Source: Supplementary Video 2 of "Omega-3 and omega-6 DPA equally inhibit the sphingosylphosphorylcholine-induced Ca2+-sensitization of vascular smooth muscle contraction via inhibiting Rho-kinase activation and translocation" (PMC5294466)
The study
The authors test whether two forms of the fatty acid docosapentaenoic acid (n-3 and n-6 DPA) affect the response of vascular smooth muscle to sphingosylphosphorylcholine (SPC), a lipid known from earlier work to make arterial strips contract. They use pig coronary artery strips and cultured human coronary artery smooth muscle cells.

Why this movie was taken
It is one of three time-lapse recordings of the cultured cells (SPC alone, n-3 DPA then SPC, n-6 DPA then SPC). By the caption and file order this is the n-3 DPA one; the treatment is not printed in the frames. Near-confluent cells were kept without serum or growth factors for 48 h, pretreated with 60 µM n-3 DPA for 30 min, then given 30 µM SPC and filmed. Single panel, greyscale transmitted-light view with no fluorescent marker. One image every 30 s for 30 min (61 frames); the clock at top left runs from 0:00:00 to 0:30:00. The exact moment of SPC addition relative to the first frame is not stated. No scale bar.

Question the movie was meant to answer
What happens to the shape and length of the cells over 30 min with SPC after n-3 DPA pretreatment?

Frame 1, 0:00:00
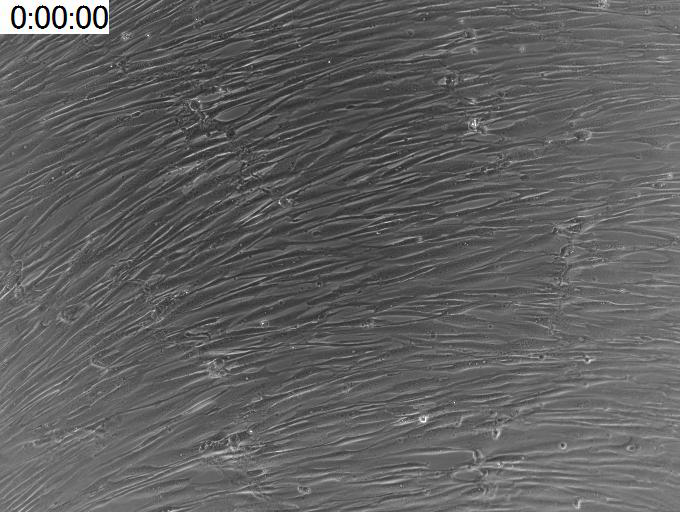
These are human coronary artery smooth muscle cells, which in the vessel wall set its diameter by sliding actin and myosin filaments anchored to the membrane and, in culture, to the dish through focal adhesions. Force depends on phosphorylation of the myosin light chain, normally raised by calcium-activated kinase and lowered by myosin phosphatase. In earlier work on arterial smooth muscle, SPC acted largely through the Src-family kinase Fyn and Rho-kinase, which inhibits the phosphatase, so tension rises with little extra calcium. The experiment asks whether n-3 DPA, probably by acting at the membrane or on this pathway, changes that response; a cell that wins against its adhesions should shorten, pull in its ends and open gaps.

At the start, the cells look relaxed and well spread: they are long, thin spindles lying side by side in a gently curving sheet, with flat bodies and bright phase edges only along their margins. Their tapered ends interleave with neighbours, and no broad cell-free gaps are evident. A few rounded or granular bodies, probably dead cells or debris, and some rough cross-running seams interrupt the sheet. Because the time of SPC addition is unknown, this is a reference state, not necessarily an unstimulated one.

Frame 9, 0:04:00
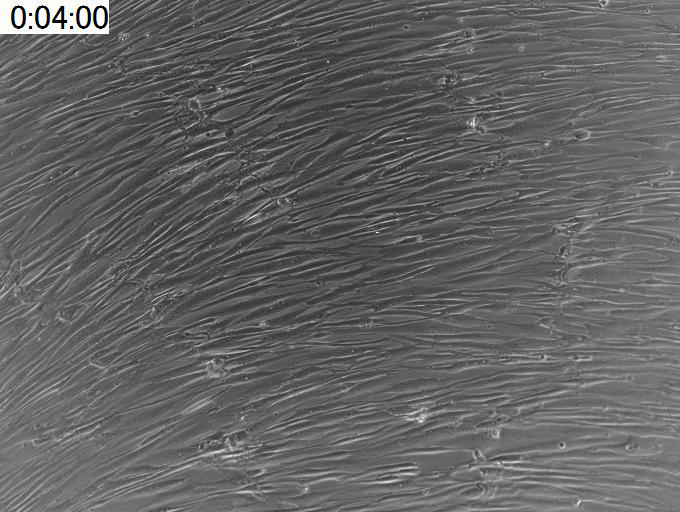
The smooth muscle sheet as a whole keeps its alignment, interleaved tips and attachment over these four minutes, but one cell end has already begun to give way. Near the lower edge, the end of a spindle bordering a small smooth patch turns from tapered to blunt and creeps back steadily from about 1:30, so the patch beside it grows slightly. Its immediate neighbours gain brighter, sharper margins. Slow, continuous withdrawal suggests that actomyosin tension is making adhesions slip, not snap, at this end.

Spindle margins also gain contrast across the whole sheet, by roughly a tenth. That could mean slight thickening of many cells as they tense, although slow settling of focus or illumination would look similar.

One compact, bright rounded body lying on the sheet becomes ragged and irregular from about 1:30 onward. It is probably a loosely attached or dying cell that is blebbing or changing shape, and the cells around it do not follow it.

The scarcity of retraction fits n-3 DPA restraining the SPC response: in the companion SPC-alone recording, several cells have already rounded up by the same clock time. The two fields are not matched, however, and SPC may have been added at different moments.

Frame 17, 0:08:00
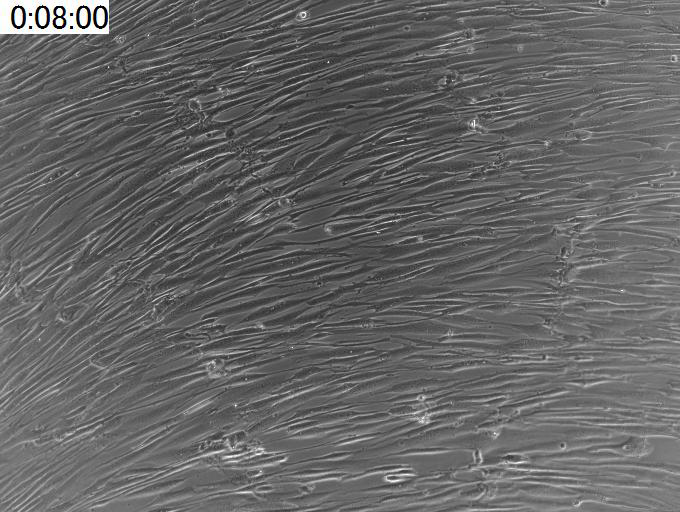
A few smooth muscle cells are now pulling in their ends at widely separated places, while the sheet as a whole stays long and attached. At the top edge, an end appears at about 5:00, recoils along the cell axis and rounds into a compact, bright ring by 6:00, which persists. Near the lower edge, one spindle in the group whose margins had sharpened draws up into a short, thick, bright-rimmed body by about 5:30 and stays that way, while the end beside it keeps creeping back. Beside the granular cluster, one end is blunt by about 5:00 to 5:30 and remains so; a second end just next to it turns bright and ragged from about 7:00. Another blunt end appears mid-sheet at about 7:30.

Actomyosin tension has probably exceeded adhesion at these ends, so they let go and the cell thickens. The top cell shows that release can be fast, within a minute, whereas the first lower-edge end has slipped for minutes. Injury or detachment could look similar.

Most neighbours keep their tapered, interleaved tips, so if SPC is the cause, the response is patchy so far: n-3 DPA may be limiting it without preventing it in every cell, or it may still be developing.

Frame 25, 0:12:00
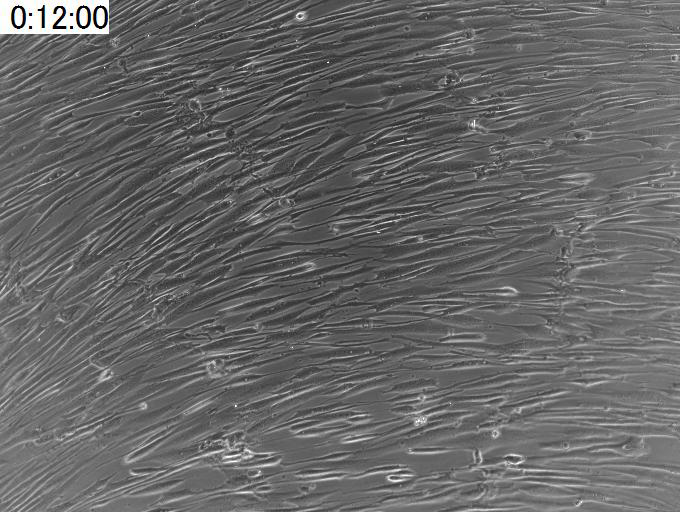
More smooth muscle cells are letting go at scattered sites, so the response was still developing at 8 minutes. New blunt, bright ends appear one after another: at the upper right by 9:00, in the lower part of the sheet by 9:30, toward the lower left by 10:00, mid-sheet by 10:30, in two neighbouring cells further down at the lower left by 11:30, and right of centre by 12:00. A dark, thick cell near the lower right meanwhile becomes a short, bright-rimmed lens between 10:00 and 12:00. Most of these ends blunt within a minute or so and then mostly stay put, which suggests that tension builds until an adhesion fails and the tip recoils. Many cells keep much of their length, probably held by their remaining adhesions.

Near the lower edge, neighbouring spindles have thickened and drawn apart, opening small gaps. Elsewhere most cells remain long and interleaved, and at the top the ring formed earlier stands alone among long neighbours.

Delayed SPC-driven contraction through Rho-kinase would fit, so n-3 DPA has not blocked shape change completely. In the companion SPC-alone recording, several times as many cells have rounded by this time and large cell-free areas are opening, which is consistent with restraint, although these are single, unmatched fields.

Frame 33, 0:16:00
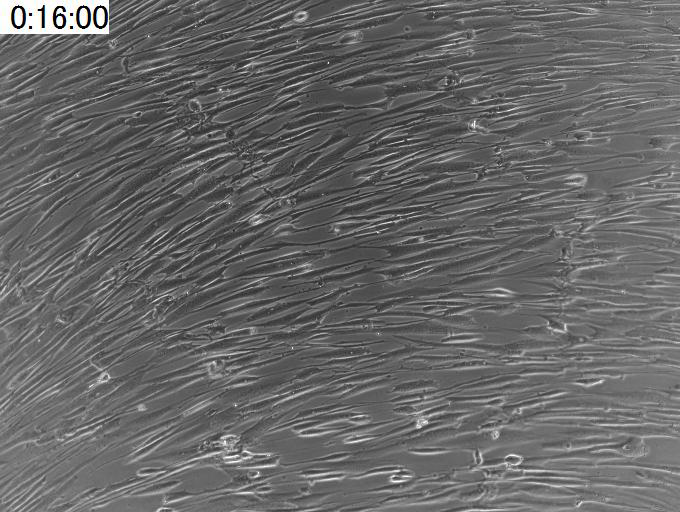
Individual smooth muscle cells keep giving way, now with a second cell near the top edge, close to the ring formed earlier. Its end withdraws at about 13:00, is compact and bright by 13:30, then broadens and becomes fainter. A cell beside the cross-running seam pulls into a bright, angular form by about 15:00, and toward the right another end shortens to a blunt tip by 15:30. The scattered timing suggests that cells reach the point of adhesion failure independently, and not by one pulling on the next.

Blunted ends do not all stay put: one of the pair at the lower left withdraws further and loses its bright rim by about 13:30, while one right of centre changes from rounded to pointed from about 13:00 without moving much, perhaps by flattening, re-adhering or being drawn out by a remaining attachment. Smooth patches between some spindles grow, probably small gaps or thin spread cells.

Most cells remain long and aligned. This fits slow, partial Rho-kinase-driven contraction, perhaps limited by n-3 DPA, though variable adhesion could also explain the patchiness.

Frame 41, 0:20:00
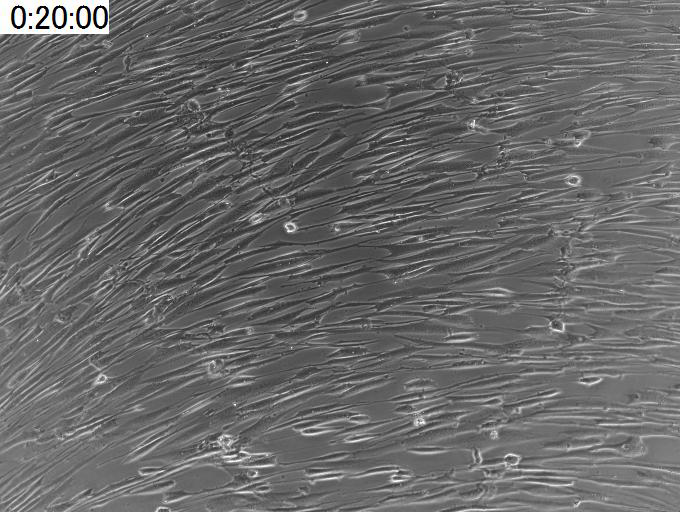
More smooth muscle cells now go beyond blunting and draw retracted ends into compact, bright, rounded forms, as the top-edge cell did earlier. Mid-sheet, a flat, faint end gains a rim by 17:30 and becomes a small, bright ring by 18:00, which persists. Toward the right, the end that had blunted by 9:00 shortens gradually and closes into a ring by about 18:00 to 18:30, and the angular cell beside the lower part of the seam becomes more compact. Once most attachments fail, cortical actomyosin probably pulls the freed part inward, making it thicker and more refractile. The mid-sheet end rounds abruptly and the right-hand one over many minutes, so the pace probably depends on how many attachments remain. Whether these are whole cells or only their ends is unclear, and detachment or early death could look alike.

New retractions also continue: a dark cell bordering the upper clear patch pulls back its end by 16:30, one at the left blunts by 18:00, and at the upper right a rounded end draws back to a short, bright hook by 19:00.

Most spindles nevertheless remain long and aligned, so the response is deepening in a minority of cells and has not become collective. That fits partial restraint by n-3 DPA, but does not show it.

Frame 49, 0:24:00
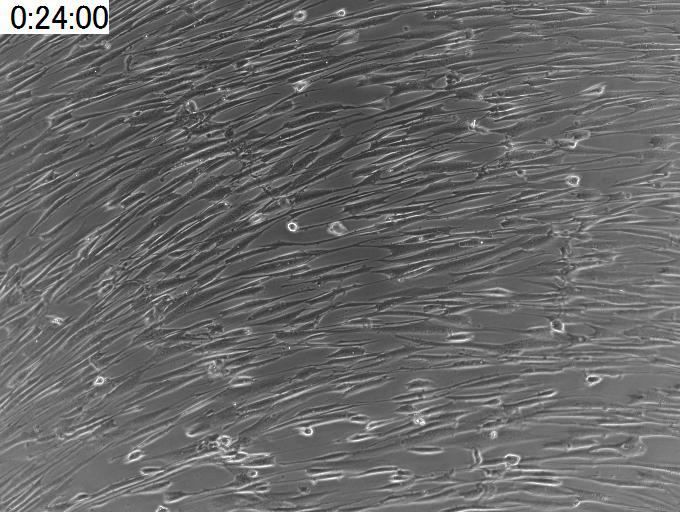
Retraction is now carrying some smooth muscle cells all the way to collapse. Two cases are clearest. A thick spindle near the lower edge, in the group that had drawn apart, is still long at 22:00, a short lens by 22:30 and a compact, bright-rimmed body by 23:30. At the lower left, the spindle that had blunted at 11:30 and then held most of its length shortens from 22:30 and is a small oval by 23:30. This suggests that whole cells, not just their ends, can round up. A cell may wait many minutes on its remaining adhesions; once those fail, recoil can take only a minute or so.

More cells take part elsewhere. Beside the upper clear patch, an end becomes compact from 21:00. Mid-sheet, next to the persistent bright ring, another cell's end broadens by 22:00 and becomes compact and ragged by 23:00 to 23:30. A spindle at the top edge draws up from 21:00 and is a small ring by 24:00. An end blunts at the upper right, and at the left one turns bright and ragged abruptly at 24:00, opening a clear patch beside it.

Most cells still stay long and aligned. n-3 DPA has therefore not prevented collapse in every cell, if SPC is the cause; weak adhesion or early death could contribute.

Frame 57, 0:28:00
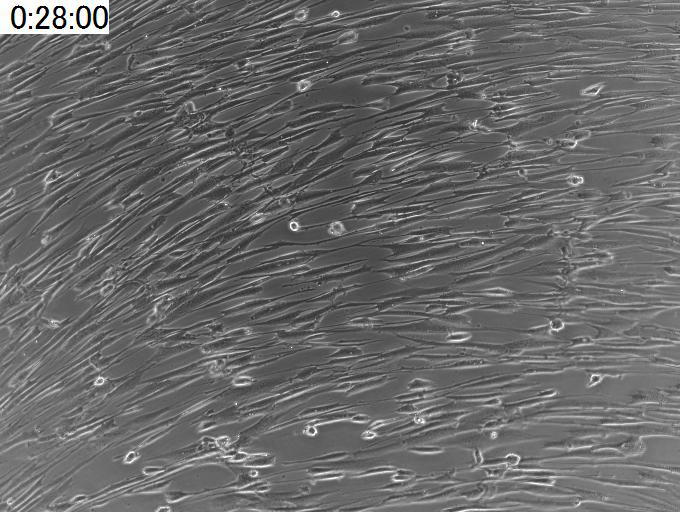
Retraction continues to recruit smooth muscle cells, with more ends letting go on the left side, where earlier ones had given way singly. There, one cell's end sharpens into a bright, angular form between 25:00 and 28:00, and another at the margin of the view blunts at 27:30. The clear patch that opened beside the ragged left-hand end keeps widening, and further in, another ragged end brightens and thickens gradually from about 26:00. A small rounded fragment also drifts in and lodges against an already blunt end on this side, so the brightening of that end is not its own retraction. Beside the right-hand seam, a faint end brightens by about 25:00 to 25:30.

Cells that had already let go keep shortening. Near the lower edge, a short spindle next to the earlier collapsed cell is pulled in from its free end and becomes compact by 27:00 to 28:00, enlarging the gap beside it. Release is thus gradual in some cells and sudden in others: remaining adhesions probably slip or let go in steps under sustained actomyosin tension.

The mid-sheet ring persists, while its ragged neighbour becomes rounder and more granular, so either could be dying. Most cells remain long and aligned. The response has not levelled off by 28 minutes, so n-3 DPA might be slowing contraction and not setting a fixed limit on it.

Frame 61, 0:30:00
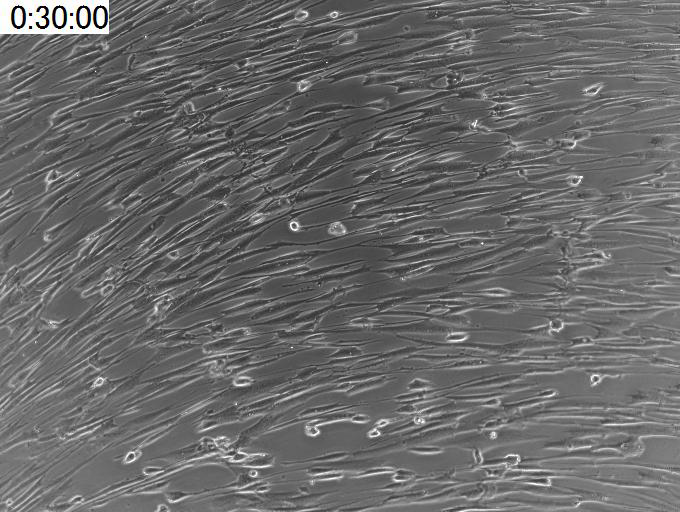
The smooth muscle cells are still retracting one by one as the recording ends, so the response has not clearly reached a plateau. Left of centre, a cell's end blunts into a bright-rimmed loop within the first 30 seconds and stays that way. Near the lower edge, a neighbour of the recently collapsed short cell, blunt at its end since about 22:30, shortens and closes into a second compact body by 29:30, leaving two small rounded bodies side by side. To their left, the cell that collapsed at 22:00 to 23:30 stays compact but becomes more irregular in outline, possibly blebbing. The bright line that seems to run from it is the margin of another long cell bordering the gap, already there before the collapse, so contracted and extended cells sit in contact.

Over 30 minutes, a scattered minority of cells blunted, shortened or rounded, while most remained long, aligned and attached. In the SPC-alone recording, roughly four times as many compact bright bodies are present at 30:00 and large cell-free areas open. That fits n-3 DPA partly restraining or slowing SPC-driven, probably Rho-kinase-dependent contraction. However, the fields are single and unmatched, the time of SPC addition is unknown, and tension below the adhesion limit would be invisible here, so neither protection nor the cause of each retraction is proved.

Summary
Coronary smooth muscle cells shorten when actomyosin tension exceeds the grip of their adhesions. In these cells SPC is known to activate Fyn and Rho-kinase, which inhibits myosin phosphatase [PMC9857160]. At 0:00 the cells form an aligned sheet of long, interleaved spindles. By 4:00 only one end near the lower edge is clearly creeping back, although margins sharpen slightly across the sheet. At 5:00 to 6:00 a top-edge cell recoils into a compact ring and a spindle near the lower edge shortens. From 9:00 to 16:00 new blunt ends appear at scattered sites. From 17:30 more retracted ends become compact and rounded. At 22:00 to 23:30 two spindles, near the lower edge and at the lower left, collapse into short bodies, showing that whole cells can probably round up. By 28:00 more left-side cells have retracted and clear patches have widened. New retractions continue to about 30:00, without a clear plateau, yet most cells remain long, aligned and attached. Tension building until adhesions slip or fail probably explains this pattern, but none of these molecules was imaged.

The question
After n-3 DPA pretreatment, most cells keep their spindle shape and most of their length through 30 minutes, while a growing minority blunt, shorten or round up and gaps widen. Compact bright bodies rise from about 4 at 0:00 to 13 at 12:00 and 29 at 30:00, and smooth, apparently cell-free patches grow from about 0.2% to 1.6% of the view. In the SPC-alone recording, the same measures reach about 112 bodies and 7%, with much rounding by 8:00; with n-6 DPA they reach about 22 bodies, after a peak near 30 at 16:00, and 2%. This fits partial restraint by both DPAs, with n-6 cells responding earlier and then levelling off while n-3 cells keep retracting slowly. It is not proof: each condition is one unmatched field, SPC timing is unknown, there is no no-SPC recording, and the treatment is inferred from caption and file order. Overlapping cells and the missing scale bar prevent a reliable mean shortening.

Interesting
First, cells retract independently: neighbours collapse or stay long, and the earliest events lie at opposite sides of the sheet. Cells may differ in adhesion, Rho-kinase activity or local dose. The patchiness is clear, its cause is not. Live RhoA reporters and paxillin imaging, with a Rho-kinase inhibitor, could test this.

Second, cells let go at two paces. The first lower-edge end slips back steadily for several minutes, while the top-edge end and the two collapsing spindles recoil within about a minute, one of them more than ten minutes after first blunting. Adhesions may slip in some cells and fail together in others. The two paces are clear, the mechanism is a guess. Sparse membrane labelling and traction force microscopy would help.

Third, one blunt end right of centre becomes pointed again within minutes, while other compact bodies persist and one becomes granular. Some retraction may be reversible, and some rounding may be death. Confidence is low, with one apparent recovery and no viability marker. SPC washout with annexin V and a membrane-impermeant dye would separate these.

